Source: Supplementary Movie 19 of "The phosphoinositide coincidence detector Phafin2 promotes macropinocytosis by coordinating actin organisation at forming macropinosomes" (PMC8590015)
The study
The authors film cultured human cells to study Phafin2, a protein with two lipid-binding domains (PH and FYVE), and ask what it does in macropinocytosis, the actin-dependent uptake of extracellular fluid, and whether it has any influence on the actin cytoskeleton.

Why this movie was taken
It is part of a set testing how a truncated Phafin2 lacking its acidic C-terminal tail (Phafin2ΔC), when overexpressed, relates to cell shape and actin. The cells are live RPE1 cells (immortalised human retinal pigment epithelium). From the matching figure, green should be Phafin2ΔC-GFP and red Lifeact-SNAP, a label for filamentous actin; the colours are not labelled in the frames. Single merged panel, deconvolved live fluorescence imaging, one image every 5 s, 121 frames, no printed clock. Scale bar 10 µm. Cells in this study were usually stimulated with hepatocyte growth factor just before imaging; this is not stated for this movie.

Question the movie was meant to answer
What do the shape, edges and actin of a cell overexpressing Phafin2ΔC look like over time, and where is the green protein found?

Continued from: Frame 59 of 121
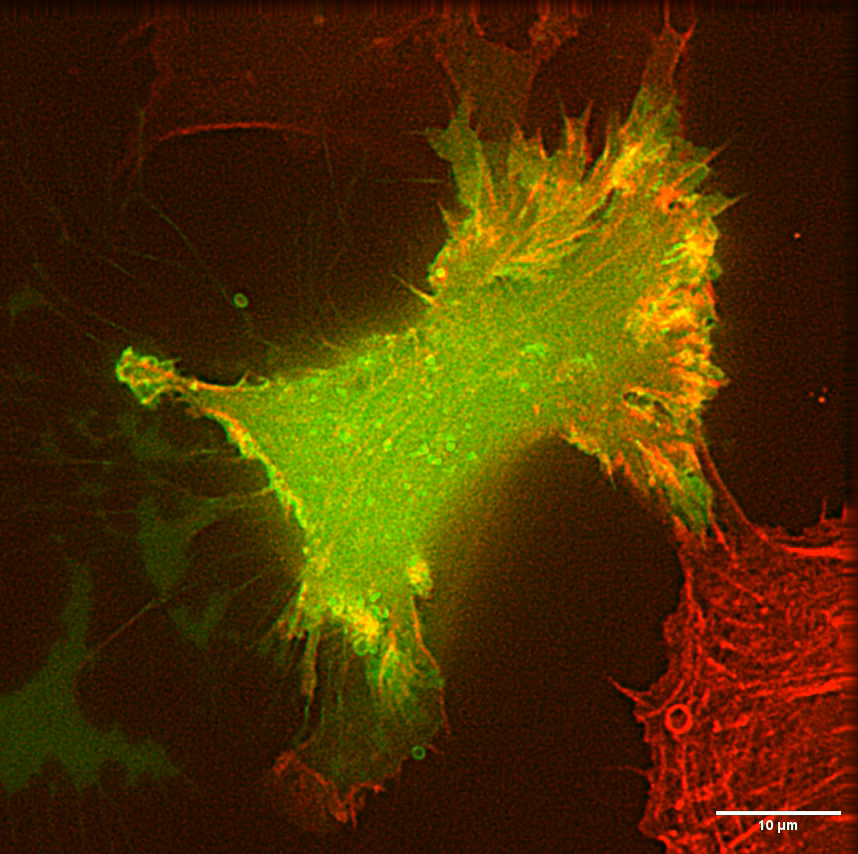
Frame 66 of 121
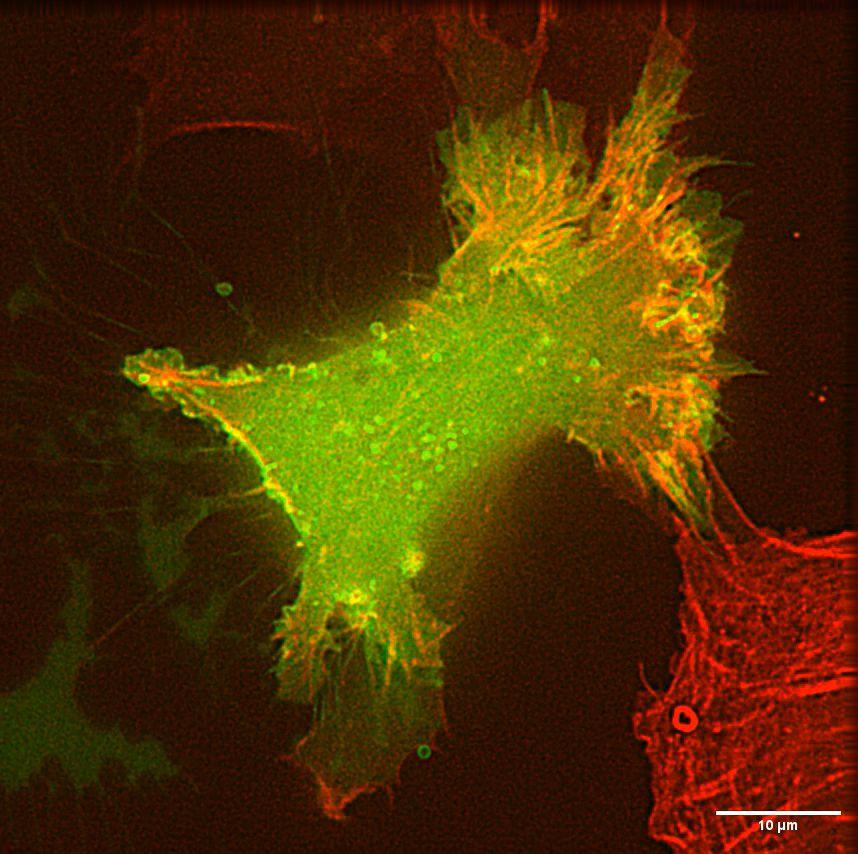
The cell shifts its upper arm back into spreading: over about 20 s, membrane advances 3 µm or so between the spikes, turning a jagged margin into a broad fan. Lifeact bundles now radiate through it from a common base, so bundles probably template the sheet while branched actin fills between them. Along the arm's right side, new spikes and thin, Lifeact-poor flaps emerge beyond the ruffles. The lower right opening rounds up by mid-interval, then actin-rich folds largely close it, again favouring a transient opening.

The lower arm's compact actin band disperses as a spiked flap spreads on its left, and a new gap opens at its base. Small Phafin2ΔC-rimmed beads appear along the upper concave margin; blebs are likely, since they sit at the edge. Central vesicles look crisper, possibly through focus.

In the neighbour, the Lifeact ring thickens while its lumen narrows and it shifts about 0.5 µm inward. That fits an actin-coated macropinosome or a constricting cup, and shows no coat shedding yet.

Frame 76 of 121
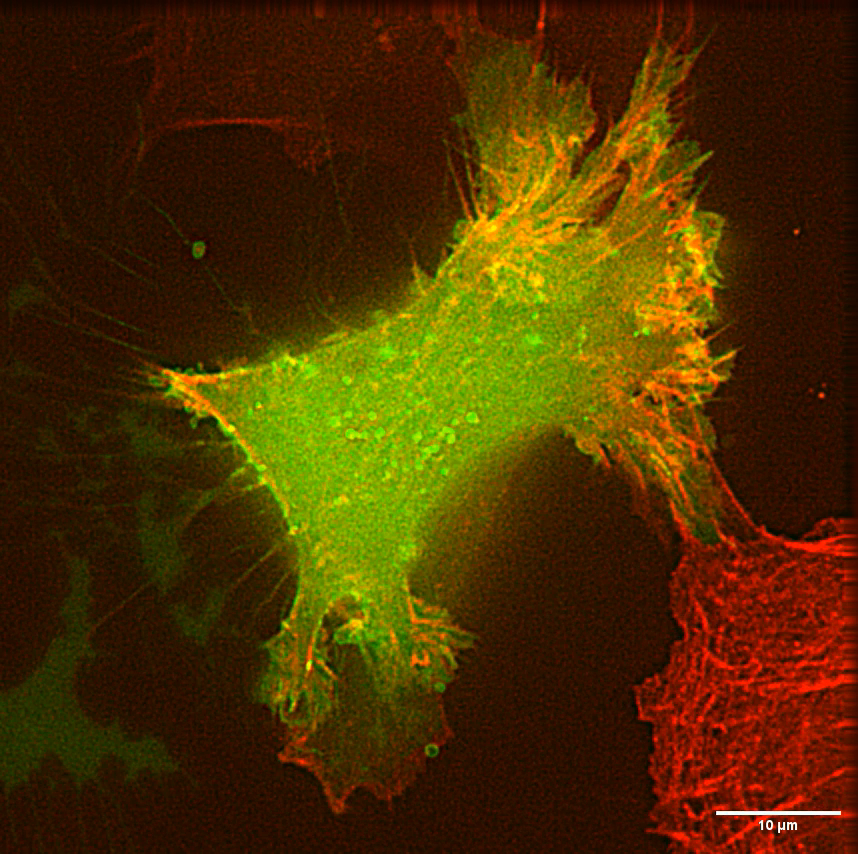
The neighbour's Lifeact ring narrows and then disappears within about 10 s, midway through these 50 s. That fits abrupt actin disassembly around an internalised macropinosome, but a cup closing off or leaving focus would look the same, and without detectable Phafin2ΔC no surviving vesicle can be followed.

The overexpressing cell's left tip loses its convoluted knob and withdraws about 3 µm, mostly in the last 15 s, leaving a sharp point trailing fine strands, as if adhesions yielded to cortical tension. Most beads along the upper concave margin also vanish, supporting blebs. The ring beyond that edge drifts nearly 4 µm farther out along its strand, so it is probably a shed membrane remnant.

The upper arm extends but narrows, with a slit opening between its bundles, while its right flaps fold into actin-rich ruffles. Behind these ruffles a straight Phafin2ΔC rod 1–2 µm long holds its place for most of the interval, then breaks into dots in the last 5–10 s, which suggests a membrane tubule undergoing fission. The lower arm's basal gap becomes an arch between two ruffling flaps. Deeper inside, a Lifeact-positive rod lies near a Phafin2ΔC vesicle for some 20 s; a functional link is uncertain.

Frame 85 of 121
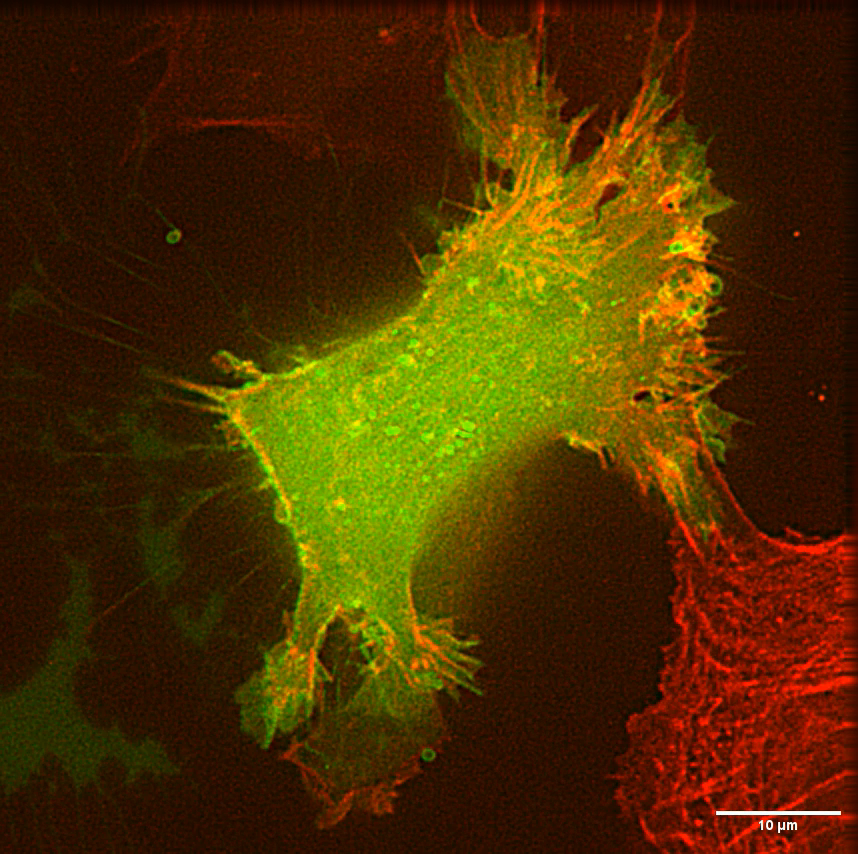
The cell keeps withdrawing its left tip, by about 5 µm over these 45 s, and leaves taut strands ahead of it. The retreat is fairly steady, so adhesions probably yield one after another to cortical tension. A crumpled membrane fold emerges beside the tip midway through.

At the right margin, ruffles curl into a cluster of rings over the last 20–25 s, and one of them begins to enter the cell. A compact ring just over 1 µm wide appears inside an actin-rich ruffle, strongly positive for both proteins; within 10 s it moves about 1 µm inward and its Lifeact falls well below its Phafin2ΔC. That fits a sealed macropinosome shedding actin: in other RPE1 cells, full-length Phafin2 marks nascent macropinosomes directly after scission [PMC8325962]. A larger ring at the extreme edge also loses Lifeact but stays put, so a curled fold or bleb remains more likely there.

In the upper arm, Lifeact bundles realign into a comb reaching into the cell body as the slit narrows and the right flap shortens. Several central Phafin2ΔC vesicles become elongated, and near the deep concave edge a short, straight rod about 1 µm long appears among them; tubulation or squeezing could explain this. The lower arm's flaps spread around a widening gap. The neighbour's lower edge also advances roughly 2 µm.

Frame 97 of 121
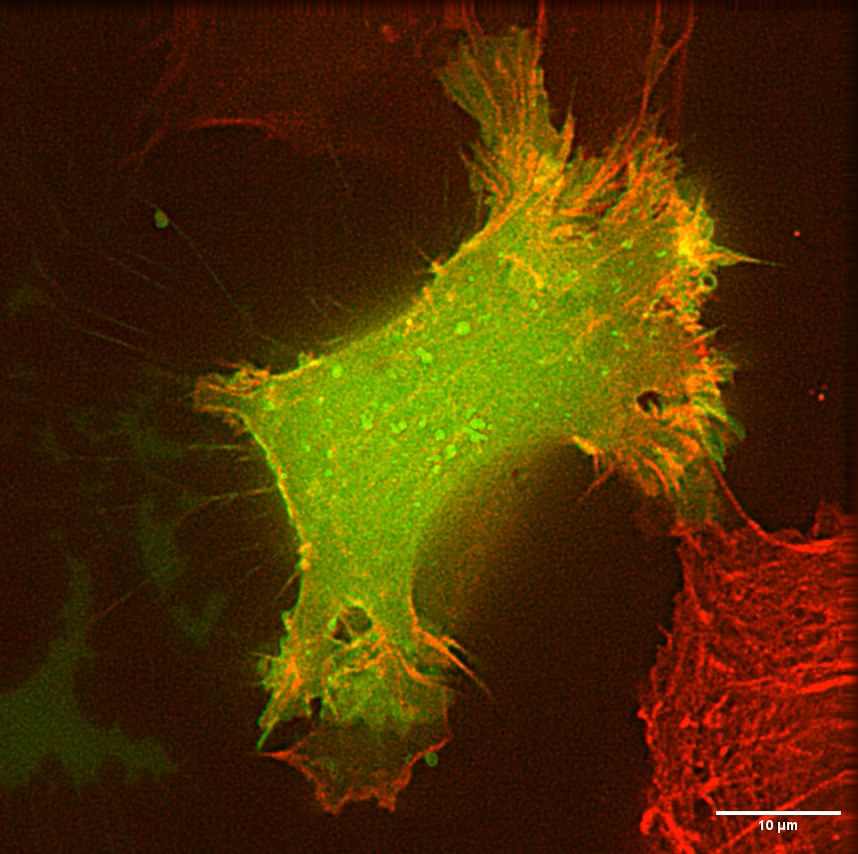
The most informative event is at the right margin, where the compact Phafin2ΔC ring leaves the ruffles and enters the lamella. It travels about 2 µm farther inward over the first 20 s, is stretched to twice its width as it emerges from the actin cluster, pinches into a dumbbell that regains Lifeact, then collapses into a hook and is lost by 25–30 s. This looks like a newly internalised macropinosome squeezed by actin that fails to mature, although no fluid tracer proves uptake. Lifeact-poor Phafin2ΔC rods and dots then appear behind the ruffles, possibly tubules or fragments. The larger edge ring stays put, favouring a bleb or fold. Near the deep concave edge, another Phafin2ΔC rod lengthens from roughly 1 to 2 µm with vesicles against its ends.

The lower arm shows how one of its gaps forms: ruffling flaps on either side of the arch grow toward each other and meet over the last 20–30 s, enclosing a rounded opening about 2.5 µm wide. Its dark interior was outside the arm beforehand, so a round, actin-edged hole here is not a vacuole. The lower right opening also widens and rounds.

Upper left bulges come and go within about 20 s, like blebs, while the upper right spikes retract. The left tip stops withdrawing and pushes out a crumpled flap; the neighbour's lower edge retreats about 2 µm.

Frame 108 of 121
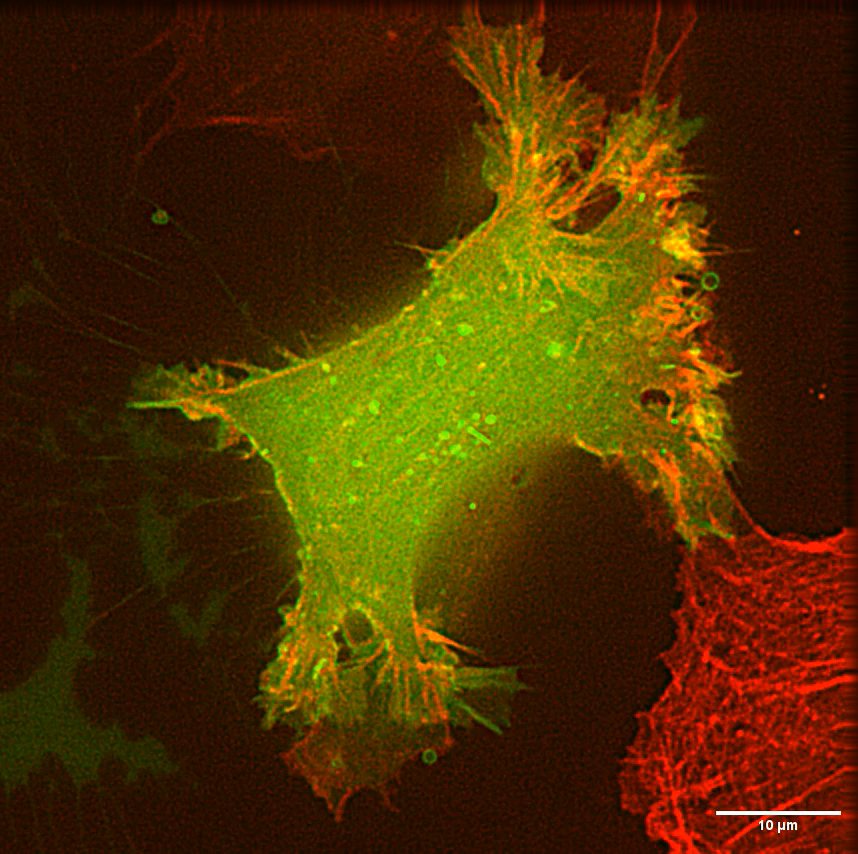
The cell reverses its left-side retraction: over these 55 s the tip reaches about 5 µm outward along its old strands, its new flaps rich in Phafin2ΔC but poor in Lifeact. The upper arm splits into two spreading lobes. A slit between their converging bundles opens after about 20 s into a hole roughly 5 µm long, while Lifeact bundles splay from the arm's base into the body. Pulling by those bundles probably widens it, so this too is a tension gap. In the lower arm, a Lifeact-poor sheet shoots about 4–5 µm rightward in the last 5–10 s.

The larger Phafin2ΔC ring at the right margin stays put as the ruffles draw away from it, so I favour a bleb or shed membrane over a macropinosome. Behind those ruffles, a roughly 1 µm Phafin2ΔC ring carries visible Lifeact for about 15 s, then is lost; brief actin assembly on a macropinosome or endosome, or an overlapping fold, could explain it. The straight Phafin2ΔC rod near the deep concave edge, about 2 µm long, persists through the whole interval and rotates only slightly, which favours a tubule over motion blur.

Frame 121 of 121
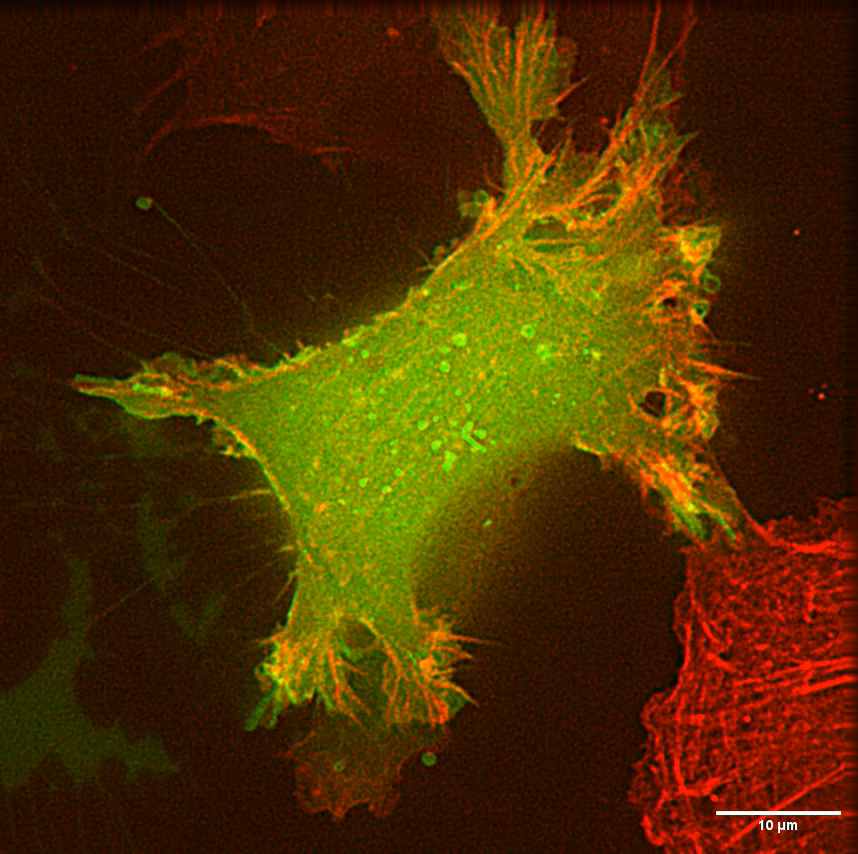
The cell ends the movie with its body in place and its arms still remodelling: over these 60 s its left tip extends another 4 µm or so, narrowing to a point with Lifeact bundles along its core. Flaps elsewhere are short-lived. The lower arm's rightward sheet collapses within about 10 s. A Lifeact-poor flap emerges on the upper arm's left side, gains spikes, then curls into an actin-rich knob and small rings within about 25 s, showing how a folding ruffle mimics a cup. The hole beneath the upper arm is divided as membrane and crossing bundles fill in, supporting a lamellar gap; the lower right opening persists.

Near the deep concave edge, the Phafin2ΔC rod lasts throughout, favouring a stable tubule, and vesicles gather against it, perhaps docking. The truncation thus remains on internal membranes. Its rims on free rings and blebs suggest a plasma-membrane fraction as well, with folding and cytoplasm adding to the edge signal. Vesicles seen earlier moving in from the ruffles resemble macropinosomes, but without a matched control neither they nor the restless edges can be attributed to Phafin2ΔC.

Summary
This RPE1 cell balances membrane protrusion, probably driven by branched actin between Lifeact bundles, against cortical tension pulling inward between adhesions. Its body stays put for 10 min while its arms turn over. The left tip retracts until about 2.5 min, extends by about 4.3 min, withdraws again between about 5 and 7 min, then reaches out to finish roughly 6 µm beyond its starting point. The upper arm spreads from about 1.7 min, repeatedly switches between spikes and fans, and ends longer. The lower arm retracts about 10 µm between about 3.3 and 5 min, then regrows partway as two ruffling flaps. Its withdrawal uncovers a dim sheet with its own Lifeact border, present from the start and probably part of another, weakly expressing cell.

Flaps fold and smooth, bleb-like bulges appear and shrink within 10–30 s. Gaps in the lamella mostly open, fill or split, as tension gaps would. Phafin2ΔC stays on small internal vesicles throughout. At the right margin, small Phafin2ΔC vesicles emerge from actin-rich ruffles and move 2–3 µm inward, as newly formed macropinosomes would, though no fluid tracer proves uptake.

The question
The movie answers this partly. It shows clearly that this Phafin2ΔC-overexpressing cell has several arms, concave actin-lined margins, restless spiked, ruffled and blebbing edges, and radial Lifeact bundles (frames 1, 26, 38, 52, 76, 121). Phafin2ΔC lies in the cytoplasm, on vesicle rims (frames 1, 26, 76) and on rods behind the ruffles and near the deep concave edge (frames 34–40, 64–75, 83–121). It also outlines retracting edges and blebs: the rim of one bleb is about twice as bright as its interior (frame 38), which suggests some plasma-membrane binding beyond what folding and cytoplasm explain. In a companion movie of another Phafin2ΔC cell, the protein likewise outlines the margin, and the authors report that a PI4K inhibitor displaces it from there.

This movie alone does not show that the truncation causes the shape. It holds no matched control or full-length comparison, and the neighbour lacking detectable Phafin2ΔC also remodels its edge and formed two actin rings (frames 55–71).

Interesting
Vesicles enter from the right ruffles at least twice with actin changes that can be followed. One ring loses its Lifeact within about 15 s as it moves in (frames 19–22). Another sheds Lifeact, is stretched, pinches into a dumbbell that regains Lifeact and collapses (frames 83–90). I am confident of the movement, less so of sealing. Failed maturation is one reading; leaving focus is another. A fluid dextran, a membrane marker and a full-length control would test it.

A Phafin2ΔC-positive bead moves outward along a strand by about 12 µm from frame 52 to 121, away from the cell, while a second ring left by the lower arm near frame 47 stays still. They could be shed blebs or migrasome-like remnants, the first carried by fibre recoil or sliding. I am confident of the movement, not of the identity. Membrane dye, a tetraspanin-4 marker and faster imaging would help.

Vesicles gather around a Phafin2ΔC rod that lasts at least 3 min and lengthens from about 1 to 2 µm (frames 83–121). In other work, Phafin2 promotes recycling tubules on macropinosomes [PMC8325962], so it could be such a tubule, or an overexpression artefact. I am moderately confident that it is a tubule. JIP4 and sorting-nexin markers, VPS34 inhibition, low expression levels and electron microscopy could separate these.

